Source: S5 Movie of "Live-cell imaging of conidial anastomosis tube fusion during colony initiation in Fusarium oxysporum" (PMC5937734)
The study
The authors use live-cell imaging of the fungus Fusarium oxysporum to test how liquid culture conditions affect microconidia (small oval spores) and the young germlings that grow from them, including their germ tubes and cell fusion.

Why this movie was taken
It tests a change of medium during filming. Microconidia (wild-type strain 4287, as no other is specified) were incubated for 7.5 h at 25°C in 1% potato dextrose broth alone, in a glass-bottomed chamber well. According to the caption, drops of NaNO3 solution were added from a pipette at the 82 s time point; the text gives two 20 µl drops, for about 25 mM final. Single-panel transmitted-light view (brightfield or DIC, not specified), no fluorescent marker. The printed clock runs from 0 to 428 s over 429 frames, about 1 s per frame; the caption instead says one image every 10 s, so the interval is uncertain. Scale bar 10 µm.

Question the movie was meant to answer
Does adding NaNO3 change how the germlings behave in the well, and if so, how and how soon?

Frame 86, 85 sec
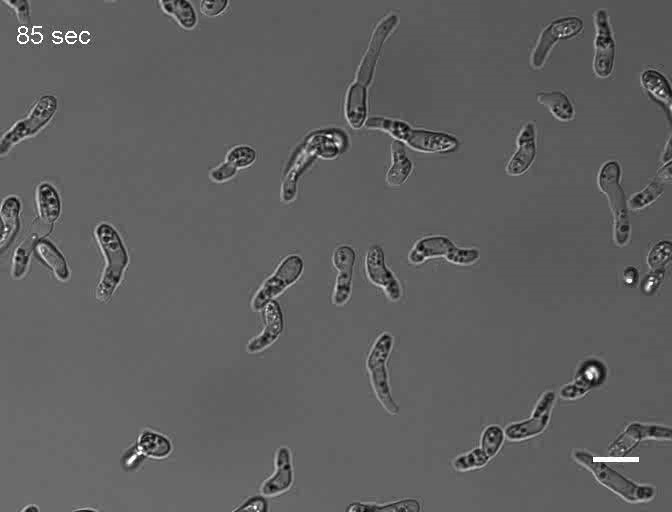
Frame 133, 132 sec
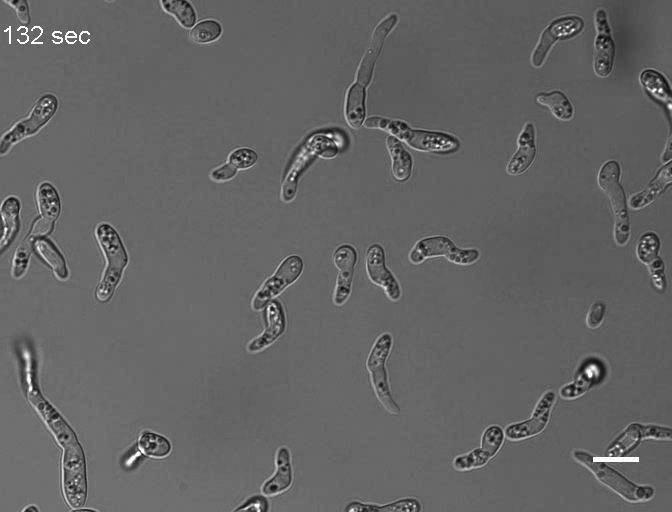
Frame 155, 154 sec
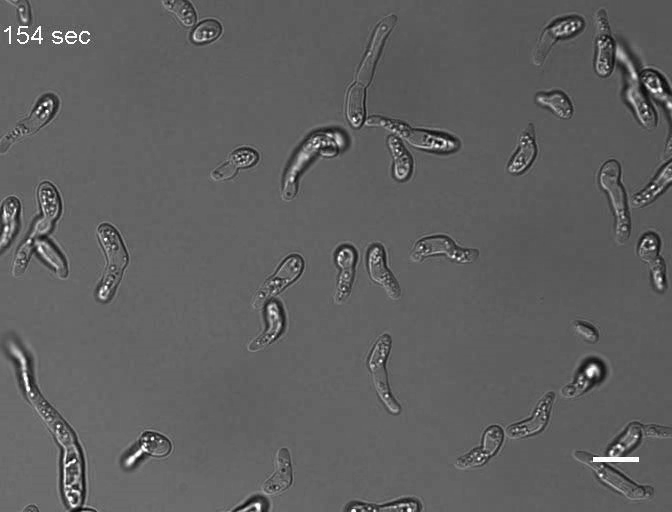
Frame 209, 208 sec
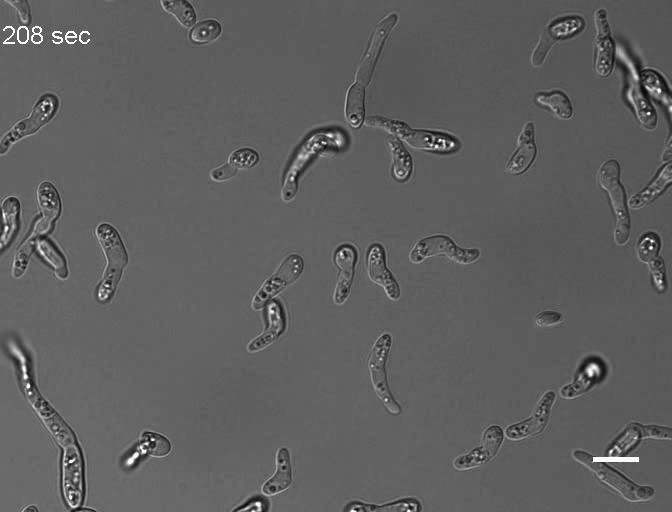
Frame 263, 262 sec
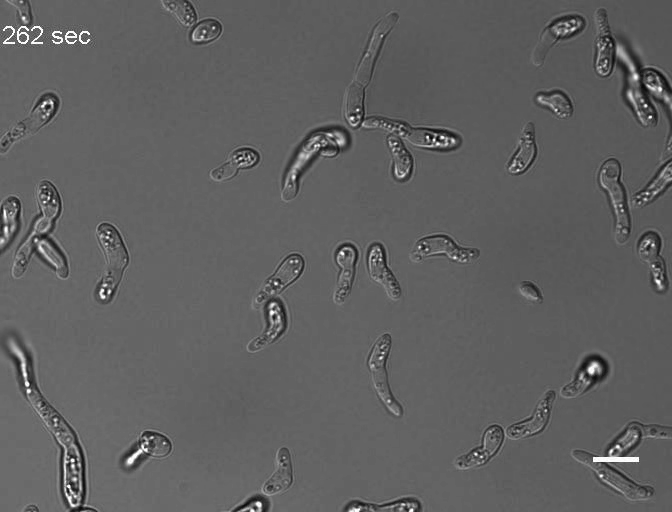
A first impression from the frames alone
One small, apparently unswollen spore never sticks, although it stays near the glass in the same salt. Seen: this spore tumbles and reverses for over 300 frames. It stays close to the focal plane, touches the arched germling's tube tip around frames 316-325, and leaves again. It looks smaller and smoother than the held cells and lacks their obvious inclusions. Inference: screening by salt alone is not enough; wall state matters. A dormant wall, perhaps with an intact outer layer, may hide the sticky polymers that swelling exposes, so swelling could mark the onset of adhesiveness. This rests on one cell.

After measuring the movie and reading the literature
One small unsprouted spore stays loose in salt
After salt fixed the sprouted fungal spores in view, one small unsprouted spore kept drifting to the end of the film, while the only other unsprouted spore followed, a larger one, came to rest against a neighbour and later sprouted.

No test here shows why the spore stays loose. Viability, wall state and height above the glass cannot be read from these movies, and the one size test possible gave a mixed result.

What is seen is sound. After nitrate, one small ungerminated Fusarium oxysporum spore goes on turning and wandering while germlings around it are fixed. Followed from frame 92 to the end, it moves about 1.4 um per frame with near-linear mean squared displacement and no halt. It meets the arched germling's tip in projection at about frames 316-325 and leaves. It measures 6.8 x 4.3 um with halo and does not widen. The printed 1 s clock would make it diffuse faster than free water allows; the caption's 10 s interval fits and implies nearly an hour.

A second ungerminated spore, missed by the first reader, enters near frame 90, turns beside a germling and is fixed by about frame 116. It is larger, about 8.4 x 5.8 um, and sends out a germ tube from about frame 280. So 1 of 2 ungerminated spores followed was held, and lack of a germ tube alone does not keep a spore loose. Whether glass or the neighbour holds it is open.

In S2, in nitrate from the start, cells under 4.4 um wide were in place 30 s later in 1 of 45 sightings; wider short cells rose from 23% to 63% held. These are repeat sightings of an unknown number of spores, with a cut chosen afterwards. Several measurements go the other way: above the cut there is little trend, the widest cells are seldom held early, and by area in the first 60 frames larger cells were held less than mid-sized ones. In S3 and S4 at 12 h, 4 of 5 ungerminated ovals were held; in S1 without salt, 3 of 3 moved.

The best reading is that spores gain the ability to adhere with time or activation, and this one had not, or could not. A dead or inert spore is the main rival, then chance. Swelling as the switch is not established, and hidden sticky polymers are untested.

The source paper already says that few ungerminated spores adhere while all germlings do, and suggests competence acquired with time. Its Fig 3A pools all stages, Fig 2 shows end states, and no figure is captioned as the S5 experiment. What is left as new is small: one spore free and one fixed before germination, with a weak width pattern to test.

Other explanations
(1) Dead, inert or never-germinating spore, 0.3. For: no swelling or germination through the track. Against: normal outline; no dye, so cannot be excluded. 
(2) Chance or slow kinetics, adhesion of any spore being a waiting-time process, 0.2. For: held fraction of ordinary-sized cells in S2 rises 23% to 63%, and Fig 3A rises over hours. Against: the narrow class does not rise (0/21 later), though few sightings. 
(3) Geometry: a small light spore rides higher with less contact, 0.1; it often tips on end, but stays near focus. Height not measured. 
(4) Residual flow, below 0.05: MSD near-linear, direction reverses, mobility persists to the end; the faster early window allows some flow then. 
(5) Tracking or splice artefact, below 0.02: overlays follow the spore and neighbours are still. The field changes at frames 83-86, so its state before nitrate is unknown.

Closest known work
PMC5937734 (opened; the source and the nearest known paper): same species, salt and assay. It already says that ungerminated conidia mostly do not adhere while germlings do, and that competence comes with time. Left as new: one small spore free through the S5 film beside one larger ungerminated spore that is fixed before it germinates, and a weak width pattern in S2. 
PMC9973262 (opened in passages, Aspergillus niger): conidia and germlings aggregate by different mechanisms and some stay single; cell to cell, not cell to glass. It cites work on alpha-1,3-glucan and germinating A. fumigatus conidia, not read. 
PMC9363317, PMC7825634 (openings only): conidia of one Aspergillus population swell or germinate unevenly, an ordinary reason for one lagging spore. 
PMC7389560 (opening only): rodlet layer of A. fumigatus conidia; an analogy for the mechanism, not evidence in Fusarium.

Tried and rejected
A first blob tracker lost the spore near germlings and a second locked on to a held cell; both discarded for a static-weighted tracker checked by overlay. Area in S2 is confounded by tumbling, and in the first 60 frames ran against the idea, so width was used. At 4.4-5 um wide, held 28%, 35% and 0/9 in the three periods: no clean threshold. The one held narrow sighting was a normal-looking spore (frame 8, 4.37 um). Fisher p-values (0.04, 0.02, 2e-5) treat repeats as independent and are descriptive only. An S4 held oval looked small by eye but measured larger (9.6 x 7.0 um with halo, rescaled), so it is not a clean counterexample. Thresholds differed slightly between spore measurements (higher for the larger spore, which if anything shrinks it). Literature searches found nothing closer among open titles and abstracts; closed papers not reachable.

